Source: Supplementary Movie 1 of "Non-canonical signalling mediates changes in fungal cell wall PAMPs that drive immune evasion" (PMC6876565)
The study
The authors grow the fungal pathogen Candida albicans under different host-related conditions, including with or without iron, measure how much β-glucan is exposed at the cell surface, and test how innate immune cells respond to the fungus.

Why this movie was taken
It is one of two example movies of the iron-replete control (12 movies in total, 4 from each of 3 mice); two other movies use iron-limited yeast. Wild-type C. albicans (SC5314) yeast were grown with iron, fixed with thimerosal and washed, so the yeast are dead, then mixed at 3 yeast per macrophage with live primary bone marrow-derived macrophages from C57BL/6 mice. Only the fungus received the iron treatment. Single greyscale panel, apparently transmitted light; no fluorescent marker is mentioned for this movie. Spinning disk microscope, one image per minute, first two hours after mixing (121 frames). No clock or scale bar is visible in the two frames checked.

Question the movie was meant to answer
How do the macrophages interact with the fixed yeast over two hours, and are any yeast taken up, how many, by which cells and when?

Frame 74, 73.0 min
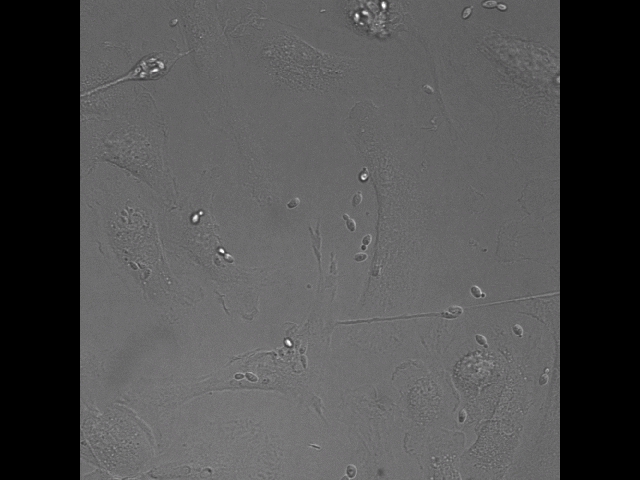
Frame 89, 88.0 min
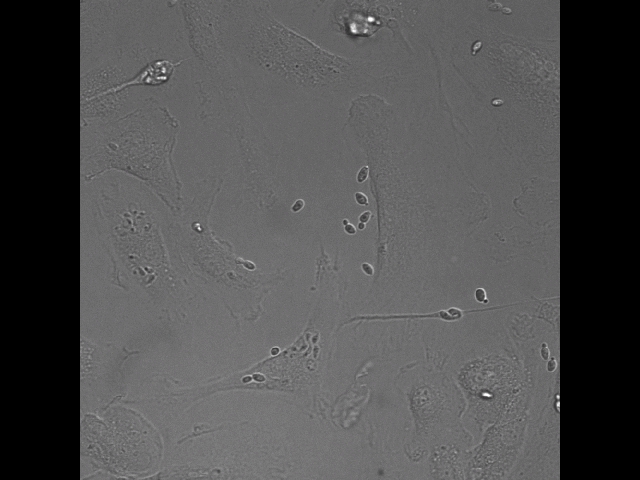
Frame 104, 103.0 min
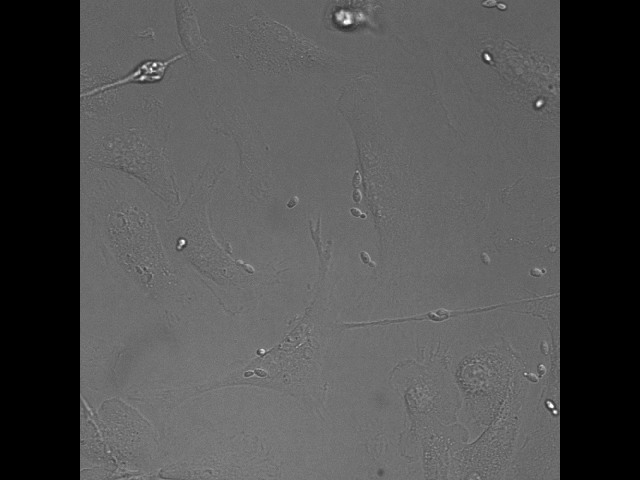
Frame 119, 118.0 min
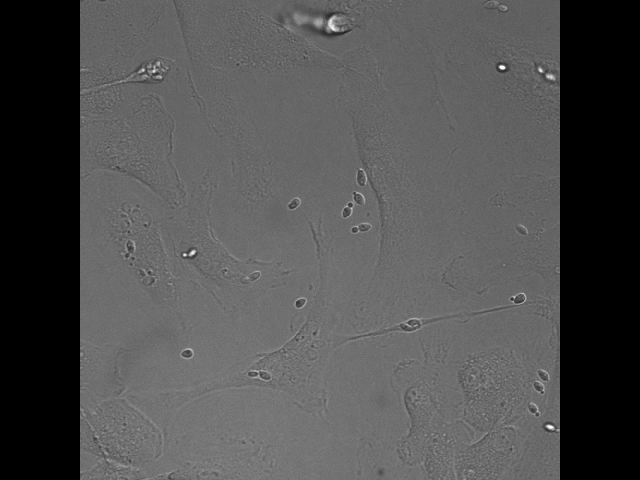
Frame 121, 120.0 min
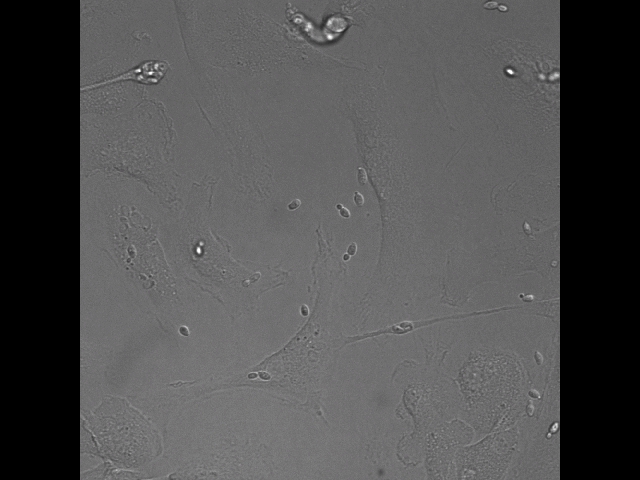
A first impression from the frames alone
The tail straightens at its bulge shortly before the yeast pair accelerates toward the tip. Seen: from about 75 to 92 min the tail bends at the bulge, with the distal segment nearly level and the proximal one inclined. The distal end then swings and the tail becomes straighter from about 99 to 113 min. The pair had crept tipward since about 30 min, but between 109 and 120 min it covers almost as much distance as in the preceding 79 min. Nearby macrophages do not shift with it, which argues against stage drift. Inference: the bulge may have been anchored to the substrate, then released, so that tension or pulling by the neighbour at the tip drags the pair along. Motor transport inside the tail would not by itself explain the change in bend. The notes report the acceleration but not the preceding change in tail geometry.

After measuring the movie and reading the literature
Yeast pair on tail outruns a persistent kink
In one macrophage tail, a kink at a dead yeast pair flattens as the far end of the tail swings and the pair then speeds toward that end, but in the last minutes the kink stays behind the pair, so simple release of an anchor at the bulge is unlikely; whether the straightening allowed the run is untested.

What caused the run is untested: no adhesion, tension or motor was measured, and the attempt to see whether the tail shaft moves with the yeast was uninformative.

A thin macrophage tail crosses the right of the field to a neighbour loaded with yeast. A yeast pair lands on it at about frame 24 and becomes a bulge. The first reader saw the tail straighten there before the pair sped up, and proposed release of an anchor at the bulge.

The observation holds for this one event. The pair moves 39 px from frame 31 to 109, then 35 px by frame 121. Its speed breaks at frame 110 (108.5-111.5), while the bend starts to fall at frame 93 (89.5-96.5). The tail is straight at about the start of the run and then bends the opposite way while the pair moves fastest.

The simple release idea is weakened. The distal half swings 21 px; the proximal half moves 2-4 px. In 7 of 7 frames from 115 to 121 the fitted kink lies behind the pair, by 11-36 px, and a fixed site near x=440 fits clearly better than the pair's position in 5 of 7. Synthetic kinks drawn at the pair were recovered there in 7 of 7. Against this, two frames do not discriminate, a second fitting method scattered, and before the run the kink cannot be separated from the creeping pair: both move from about 455-459 to about 440. A fixed attachment is therefore supported only for the last minutes. The pair could have lost its own hold there, or tail membrane could slide over the attachment.

Did straightening permit the run? For: the coincidence in time, faster motion when the tail was straight at frames 31-46, and a small step at frames 59-61 when it last passed through straight. Against: no sustained run followed that earlier passage, the fastest motion occurs when the tail is bent again, and in Movie 4, with iron-limited yeast, 1 yeast on another tail makes a comparable run while its tail is still visibly bent. Prior straightening is thus found in 0 of 1 comparable events elsewhere.

The source paper uses these movies for uptake counts only. The nearest paper opened shows virus particles carried along filopodia and retraction fibres by actin flow; theory treats large cargo in membrane tubes. What remains is a single example of a known kind of movement, with a kink that persists behind the cargo.

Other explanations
1. Bulge anchor released and whole tail dragged (first reader), about 15%. For: bend falls first; the kink cannot be separated from the pair before frame 110. Against: kink stays behind in 7 of 7 late frames (clear in 5), proximal line moves 4.3 px or less at x=460-500. Loss of the pair's own hold while the tail stays attached, or tail membrane sliding over a persistent attachment, is not excluded.
2. Coincidence: swing sets the bend, and unrelated transport, actin or membrane flow moves the pair. About 30%, compatible with the best explanation, which does not need causality.
3. Kink fit misled by faint tail or focus changes, so the kink really moved with the pair: about 15%. For: 2 of 7 frames undecided, scattered traced-path fits. Against: synthetic control 7 of 7.
4. Stage drift or tracker error for the run itself: about 3%. Against: neighbour shift 0.2 px over frames 110-120; run visible by eye.

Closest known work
Nearest opened: PMC2518865 (passages), virus particles carried along filopodia and retraction fibres at 2.2 um/min with actin retrograde flow, with confined and directed modes. Same: directed cargo motion on thin protrusions. Differs: 55 nm external particles in HeLa cells, drug tests of actin, no kink.
PMC6334941 (passages): theory for a large solid particle in a narrow membrane tube, mobility falling with tension. Same: oversized cargo bulging a tube. Differs: theory, straight tube, no attachment.
Abstracts or openings only: PMC3791455 (macrophage filopodia hold bacteria, lamellipodium lifts them), PMC6746390 (fungal conidia passed between phagocytes with tethering), PMC3305454 (video staging of Candida uptake).
Left as new: one budded yeast pair on a macrophage tail that moves ahead of a kink after the tail straightens. Nothing like this appeared among the titles and openings from 10 searches, which is a limited search.

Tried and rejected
Shaft kymographs and texture correlation: scattered lags, r about 0.15-0.7, against r about 0.9 in most frames for the pair; cannot say whether the shaft moves. Traced-path vertex fits scattered in late frames and are reported as contrary evidence. First Movie 4 track lost the yeast after frame 93; redone with hand-read seeds, whose marker lags in some frames and whose distal trace sometimes caught a free yeast, so speeds and bends there are approximate. No scale bar: speeds stay in px/min. No tool calls remained for further tests after the first report.

